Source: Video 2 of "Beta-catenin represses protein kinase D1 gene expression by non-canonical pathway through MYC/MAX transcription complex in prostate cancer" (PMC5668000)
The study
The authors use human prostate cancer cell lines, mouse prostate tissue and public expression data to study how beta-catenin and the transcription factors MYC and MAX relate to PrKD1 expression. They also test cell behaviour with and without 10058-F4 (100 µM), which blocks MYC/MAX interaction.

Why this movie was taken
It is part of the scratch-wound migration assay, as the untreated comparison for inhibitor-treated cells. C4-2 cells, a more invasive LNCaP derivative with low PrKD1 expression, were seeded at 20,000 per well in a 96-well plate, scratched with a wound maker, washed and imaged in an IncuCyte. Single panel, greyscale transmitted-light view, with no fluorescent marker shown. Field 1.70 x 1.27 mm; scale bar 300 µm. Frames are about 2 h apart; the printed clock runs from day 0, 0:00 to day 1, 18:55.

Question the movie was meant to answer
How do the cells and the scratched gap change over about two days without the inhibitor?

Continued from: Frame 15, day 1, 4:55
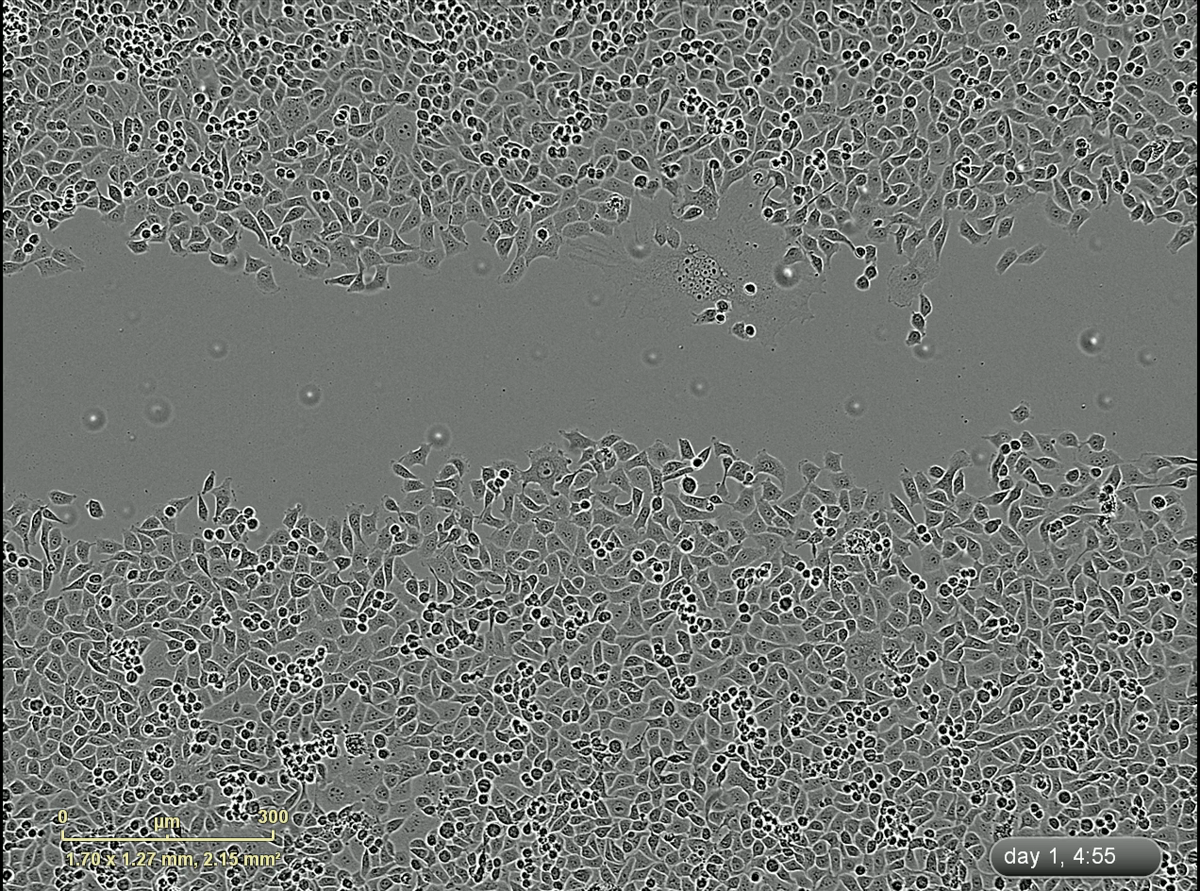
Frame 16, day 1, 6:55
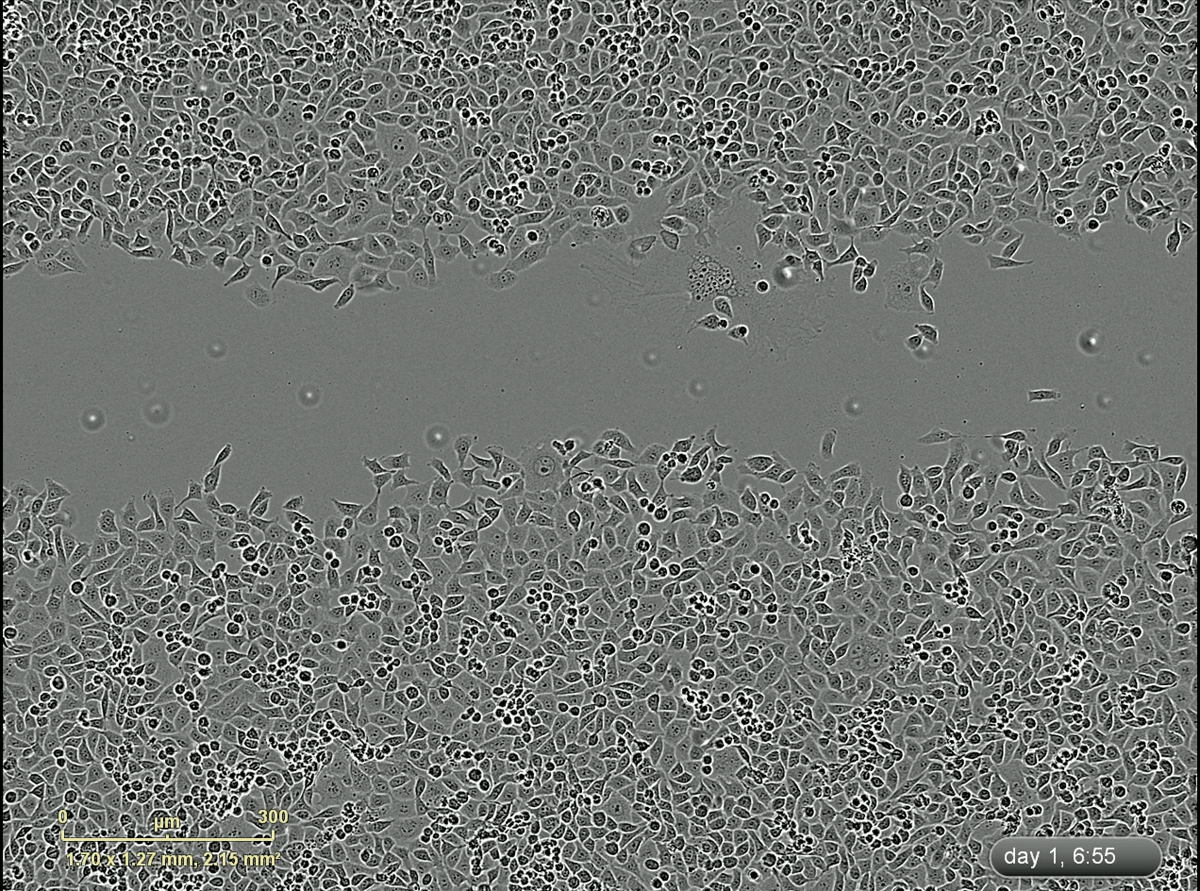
The lower sheet's body has probably paused, while its front cells keep crawling. The granular clusters that had been carried toward the gap held their position or slipped back slightly, and a large, apparently multinucleate cell about 250 µm deep hardly moved. This makes the sheet's flow episodic rather than steadily accelerating, as the last note might suggest. Loss of pulling contacts at the edge could explain it, although loosely attached clusters are imperfect tracers. Several edge cells have elongated, one appears separate from the margin, and another is joined to its neighbour by a thin strand, probably a retraction fibre or stretched contact. The most advanced scout gained about 25 µm. The gap is now a little under 0.3 mm wide.

Doublets near the giant cell and farther along the upper margin have respread, so division still seeds the gap. The pair of daughters stays in contact, now lying side by side close to the upper sheet, so sister cells can remain attached while they move. The giant cell's centre advanced only about 15 µm, mostly along the gap, slower than before.

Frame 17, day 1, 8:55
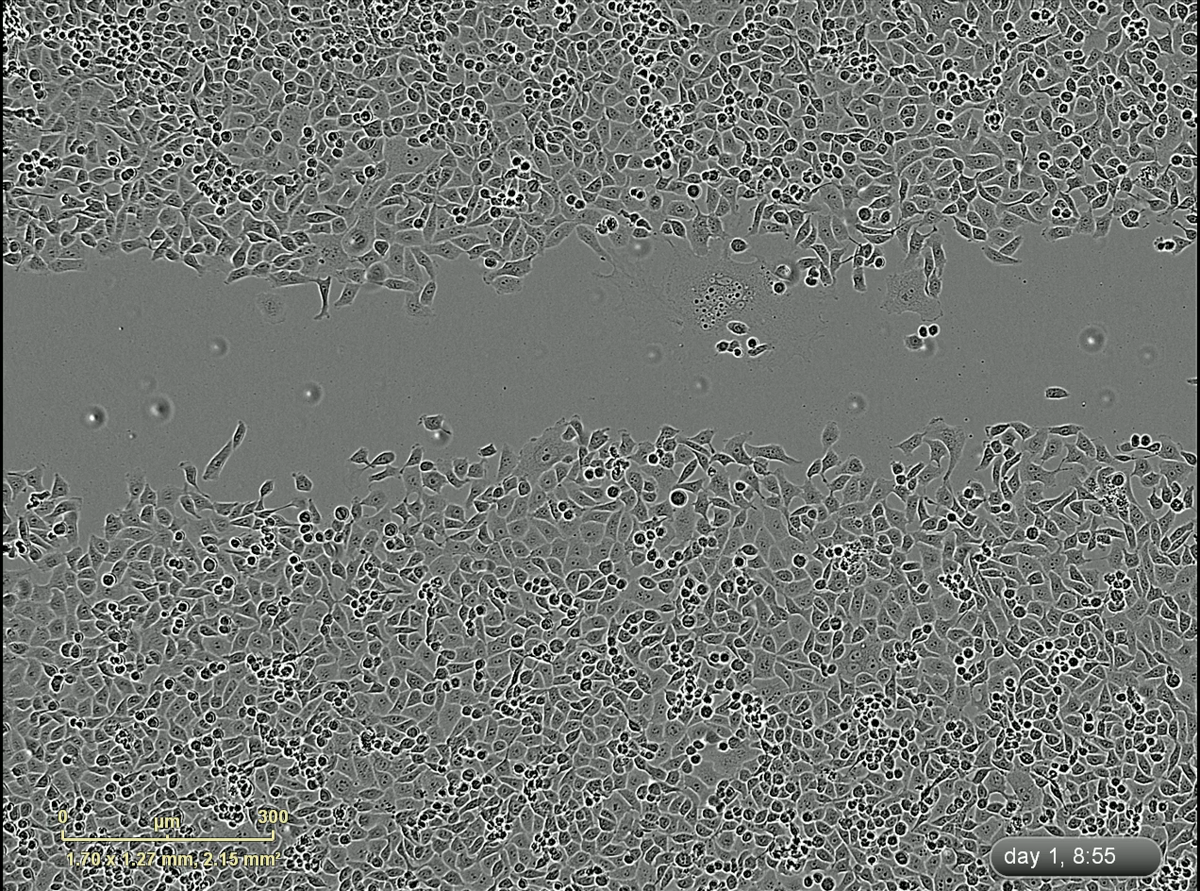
Individual and paired cells now break away from the lower front faster than the sheet behind them follows. Two cells aligned head to tail have crawled about 25 µm farther into the gap while still touching each other, and their rear has left the margin. The edge behind them hardly advanced. Nearby, another cell stands free, and a third appears to have gone roughly 50 µm ahead of its former neighbours. Adhesion at this edge is therefore weak but not absent, since a contact can persist while cells leave together. Deeper tracers disagree, some holding still and one shifting forward, so sheet flow looks patchy.

The giant cell regained speed, its centre advancing nearly 30 µm, and the small cells ahead of it kept pace. In contrast, the isolated cell in mid-gap moved only about 15 µm, mostly along the gap, so its motility contributes little to closure. New bright doublets at both margins and in the small group beyond the giant cell suggest continuing division. The gap is slightly under 0.3 mm wide.

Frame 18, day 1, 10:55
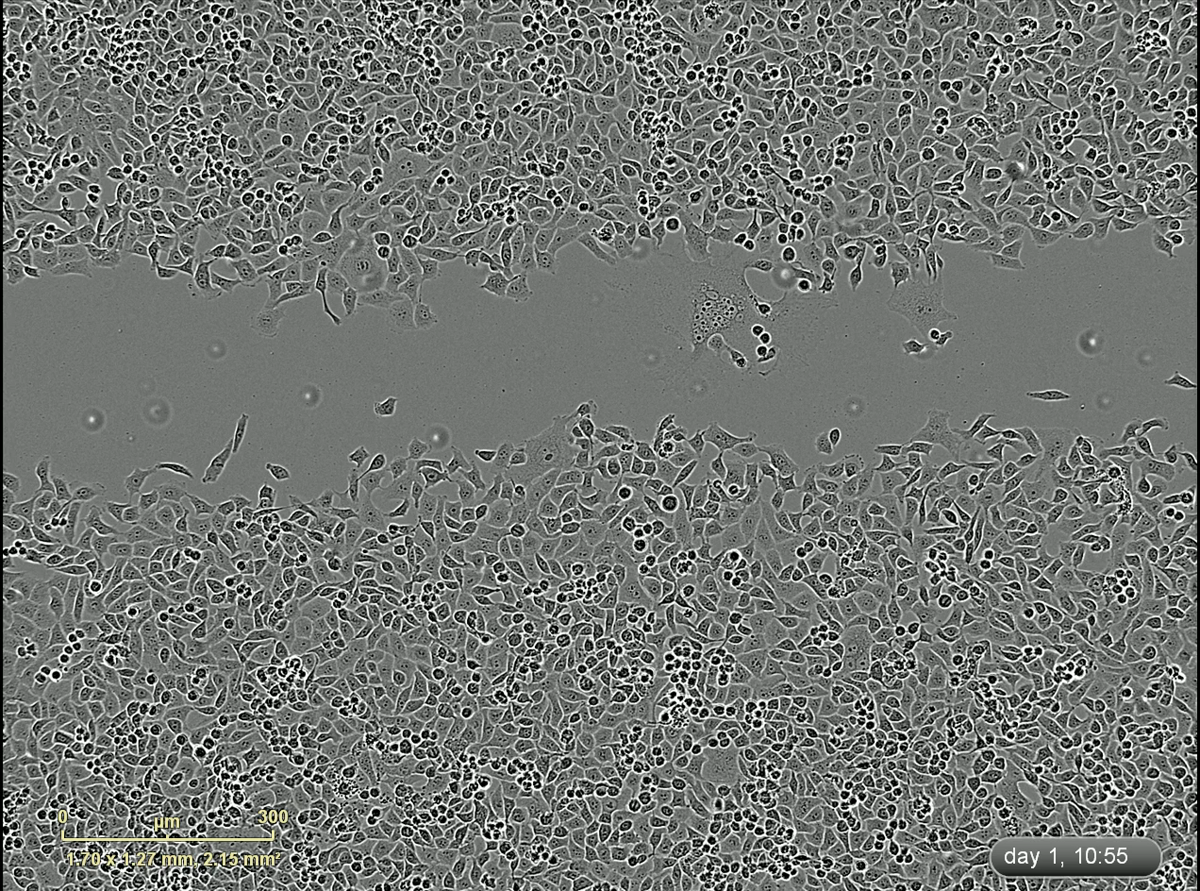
The balance at the lower front has reversed: the sheet is moving again while the breakaway pair stalls. The head-to-tail pair stays in contact but gains only about 10 µm, and neighbours have spread up beside it. Several tracers in the lower sheet's thinner side shift roughly 10-25 µm toward the gap, including the large multinucleate cell that had paused, so the flow is intermittent. Small openings and thin, stretched cells have appeared just behind this front. That favours some pulling by edge cells over crowding alone, although round clusters still suggest division.

One free cell has apparently crawled about 70 µm, mostly along the gap, if it is the scout that broke away earlier. This is fast but poorly directed. The giant cell's centre advances about 20 µm and becomes more compact, with an arc-shaped opening beside it, probably from local retraction. The small cells ahead include new bright doublets and gain little. The gap averages roughly 0.24 mm.

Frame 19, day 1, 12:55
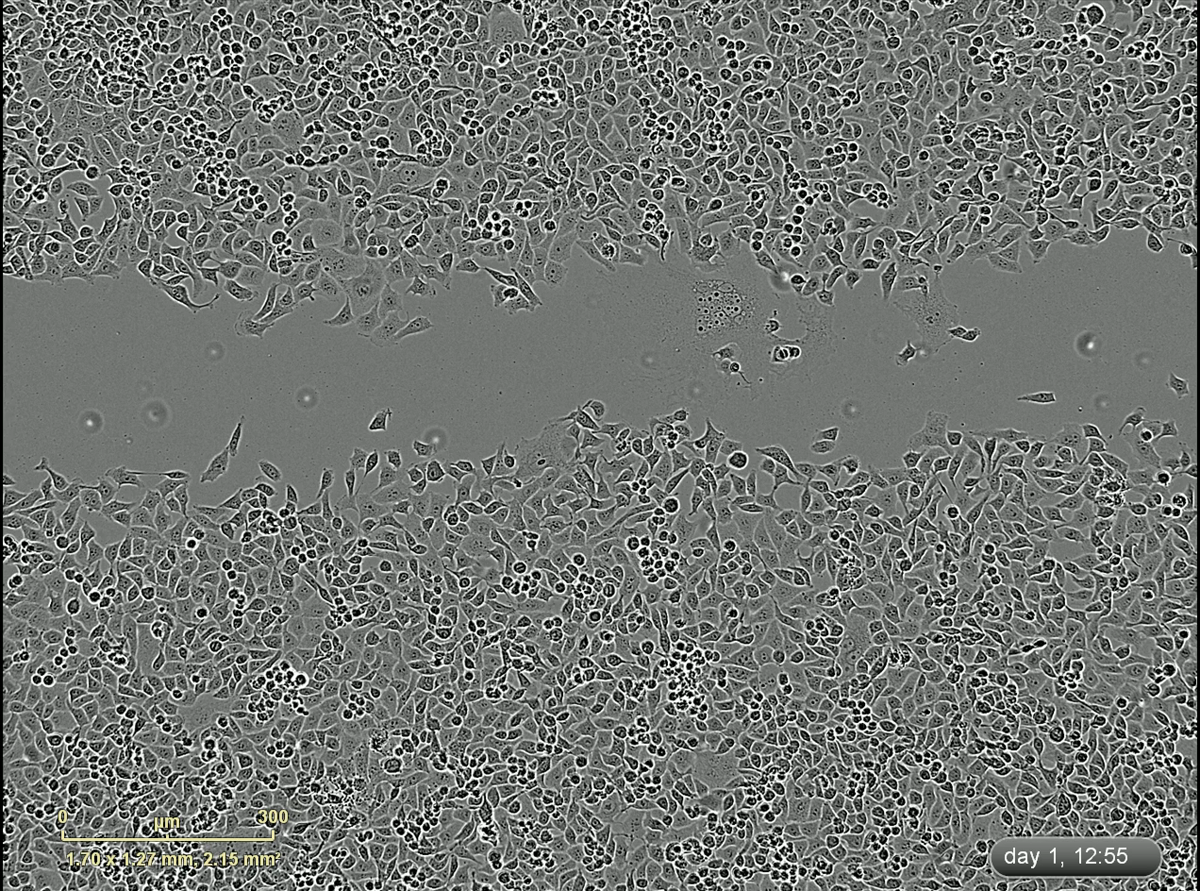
The lower front has nearly stalled, so most of this interval's small gain comes from the upper sheet, where edge cells advance roughly 10-20 µm in places and elongated neighbours join a formerly exposed flat scout. The gap is about 0.22 mm. The head-to-tail pair stays in contact without progress, and the isolated mid-gap cell slips about 15 µm back toward the lower sheet, so free cells still lack persistent direction.

Behind part of the lower edge, the multinucleate cell and nearby clusters still shift about 10-15 µm toward the gap, while a granular cluster closer to the margin does not. Cells are probably being compressed there or filling slack. One edge cell has stretched thinly along the margin, perhaps under tension.

Two groups of round cells in the lower sheet have largely dispersed among flat neighbours, favouring respreading after division over death. A doublet beyond the giant cell has also flattened. The giant cell's centre slips back roughly 10 µm toward its own sheet, and its arc-shaped opening has given way to a smaller one farther along the lamella, so its migration is episodic and can briefly reverse.

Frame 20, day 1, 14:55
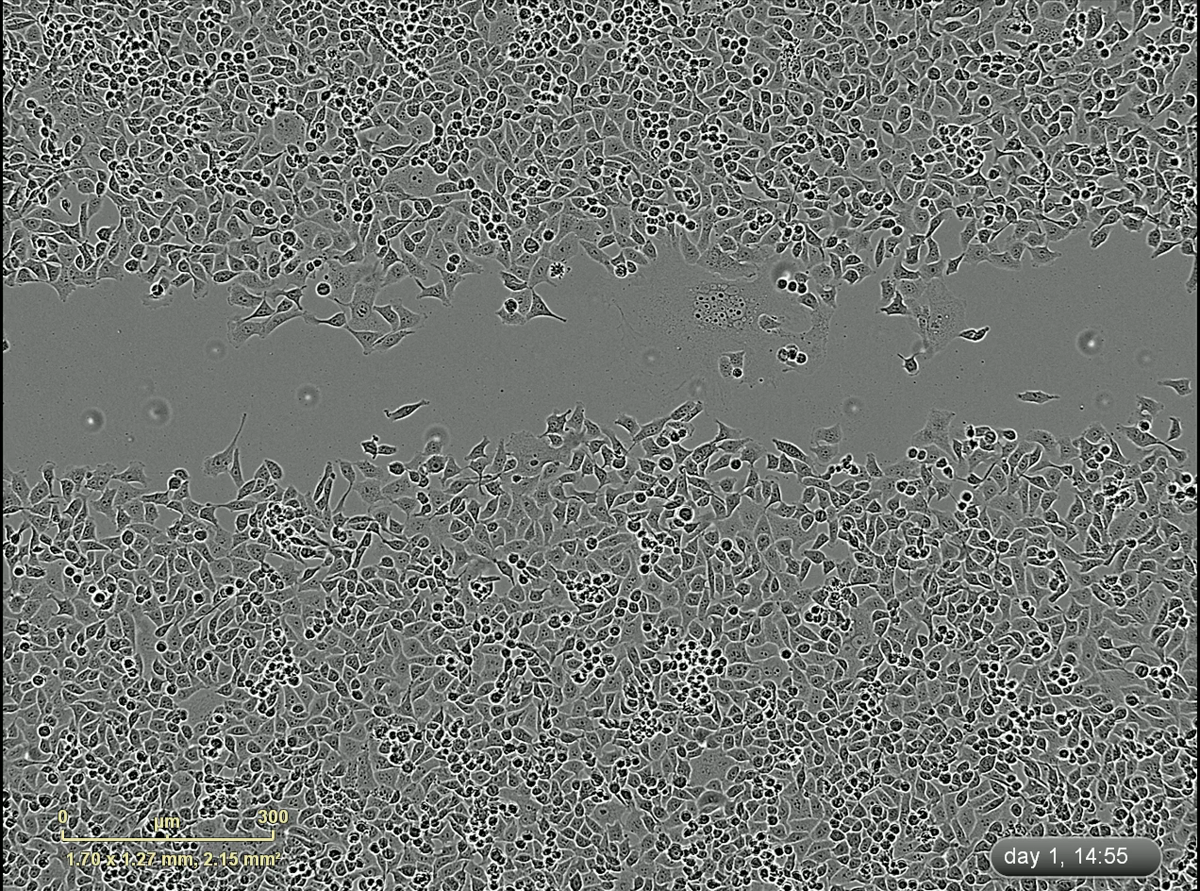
The front now favours division and respreading over net crawling, leaving the gap about 0.21 mm wide. New bright doublets and clusters sit within the lower margin, including where elongated cells lay before, most probably mitotic cells and new daughters. A compact group of about four round cells has replaced the smaller group ahead of the giant cell. Two free, touching cells beside the lower edge have flattened without advancing, while parts of both sheets gain roughly 10-20 µm.

The head-to-tail pair has lost its lead: its front cell body now lies beside its partner, with a long thin strand reaching into the gap, probably a failed protrusion or retraction fibre. The mid-gap cell appears to have elongated and crawled about 40 µm, mostly along the gap. The giant cell's centre stays put while its thin lamella spreads broadly, so protrusion is not translating into movement. At the upper margin, a cell that was flat two hours ago has become a ball of small dark lobes with a few specks beside it, which looks more like apoptotic blebbing than mitosis.

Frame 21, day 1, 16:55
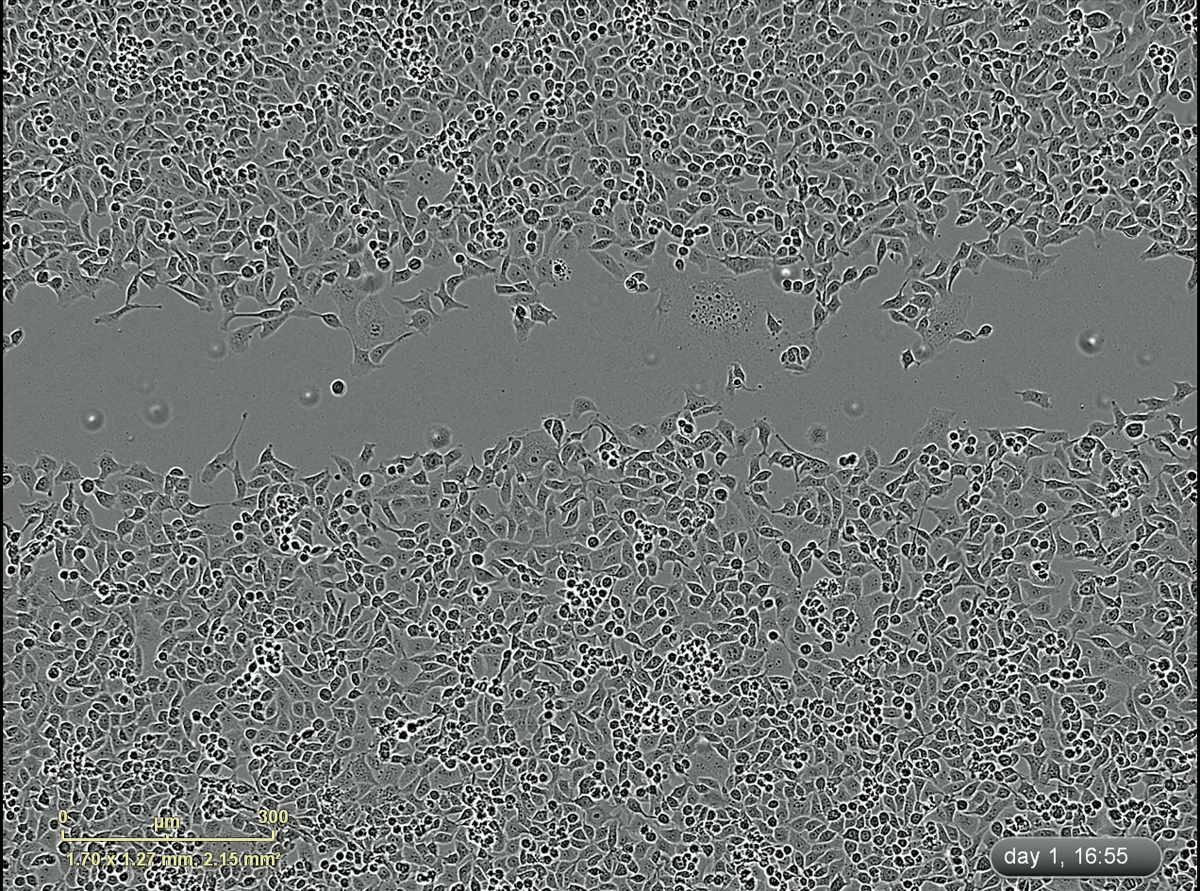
The two fronts come closest beside the giant cell, although the average gap shrinks only slightly, to about 0.2 mm. Elongated cells from the upper sheet now form a loose chain reaching the compact round group there. A small cell ahead of it has stretched toward the lower front, leaving only about 25 µm between them. The giant cell's centre hardly moves and its nucleus-like bodies are spread more loosely, probably because the cell has flattened.

Several deeper clusters in the lower sheet shift about 10 µm toward the gap, while pockets remain behind its front and one flat edge cell has become isolated and compact. Coupling therefore persists inside a leaky margin. The long strand keeps its tip in place, favouring an anchored retraction fibre over active protrusion.

The elongated mid-gap cell is gone; a round cell roughly 100 µm away may be the same one, either entering mitosis or detached and drifting. The lobed cell at the upper margin has collapsed to a dense core surrounded by scattered fragments, so it has most probably died by apoptosis.

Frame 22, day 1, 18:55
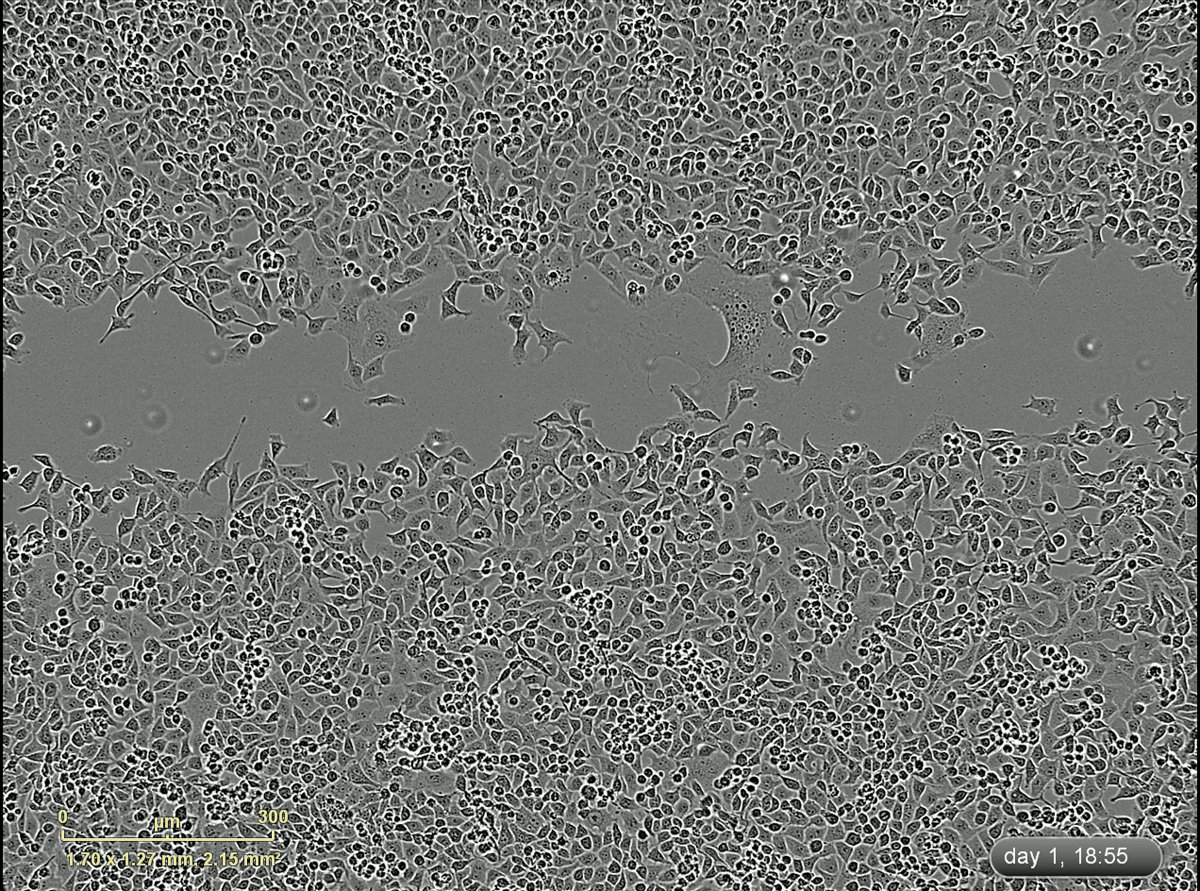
The gap stays open at the end of the movie, at a little under 0.2 mm, but the fronts nearly bridge it beside the giant cell, where a small cell ahead of the upper group now sits against or very close to lower edge cells. The giant cell's stalled state broke. One side of its lamella has collapsed into a sharp concave edge, leaving faint membrane outlines, and its nuclear cluster moved roughly 40 µm toward the opposite side, mostly along the gap. This is probably adhesion release with myosin-driven contraction, so its motion is stick-slip and poorly aimed.

The round mid-gap cell has been replaced by two spread cells about 75 µm apart, favouring mitosis over detachment. Allowing for a small field shift, both edges gained roughly 10-15 µm, and small openings and stretched cells lie behind the lower one, suggesting tension in a leaky sheet. The long strand's tip stays fixed. Fragments of the dead cell have spread over its flat neighbours, so loss accompanies division.

In this second field, the gap lost about 0.2 mm in 20 h, through division, respreading and intermittent crawling together. The movie alone cannot assign this behaviour to MYC or PrKD1.

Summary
C4-2 cells fill a scratch by combining spreading, crawling and division. In the first hours, cells rounded after scratching flattened and rebuilt contacts, so part of the early gain was recovery. From about 6:00, scouts left a loosely held edge, probably by actin-driven protrusion, and the sheet filled in behind them. The first field's gap fell from about 0.7 mm at 0:00 to about 0.45 mm at 18:00. The imaged field most likely changed between 19:48 and 22:55, so the two halves cannot be joined into one closure curve. In the second field the gap fell from a little under 0.4 mm (day 0, 22:55) to a little under 0.2 mm (day 1, 18:55). There the lower sheet shifted forward as a body around day 1, 2:55-4:55, then paused and moved again. Several rounded scouts became pairs of spread cells, so division seeded the gap, while at least one margin cell fragmented and apparently died. Free cells often stalled or crawled along the gap, so motility was only partly turned into closure.

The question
The movie answers this partly. Without the inhibitor, if this is indeed Video 2, the gap narrows steadily but stays open, while both sheets become denser. The frames at 0:00 to 18:00 show respreading and early invasion; those from day 0, 22:55 to day 1, 18:55 show slow closure, with the fronts nearly meeting beside the giant cell. The probable field change prevents a single rate over two days; the companion movie of the same assay jumps at the same clock time, so a shift of the plate or stage is likely. That companion closes only about half as fast within each part (roughly 0.15 against 0.28 mm, then 0.11 against 0.2 mm). This fits the present movie being the untreated one, but the labels are inferred and the companion starts sparser, so the difference cannot be credited to the inhibitor alone. Division is not blocked, so migration cannot be separated from growth. With no readout of MYC, beta-catenin or PrKD1, nothing here ties the behaviour to that pathway.

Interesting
1. A giant cell advances, stalls, slips back, and loses one side of its lamella by day 1, 18:55. It holds at least twenty nucleus-like bodies, so it is most probably a multinucleate, motile tumour cell; similar large cells lie in the first field's sheet from the start, so scratching need not have made them. Its DNA content is unknown. DNA and membrane staining, plus lineage tracking to separate fusion from failed cytokinesis, would test this.

2. Bright round clusters become common in the dense sheets. Earlier notes read many as division, and some dispersed into flat cells, but large clusters could also be crowded, weakly attached or dying cells. I am moderately sure they are mixed. Phospho-histone H3, a caspase reporter and confocal sections would separate these, and mitomycin C would show how much closure needs division.

3. The sheet flows in episodes while its edge sheds and regains cells, and some cells stay in contact while they move. Weak, renewable contacts could transmit pull only intermittently, but their molecule is open: one study calls C4-2 E-cadherin negative unless PKD1 is overexpressed [PMC3325232]. The flow is fairly clear, its cause a guess. Traction microscopy with labelled cadherins, with and without restored PrKD1, would test it.

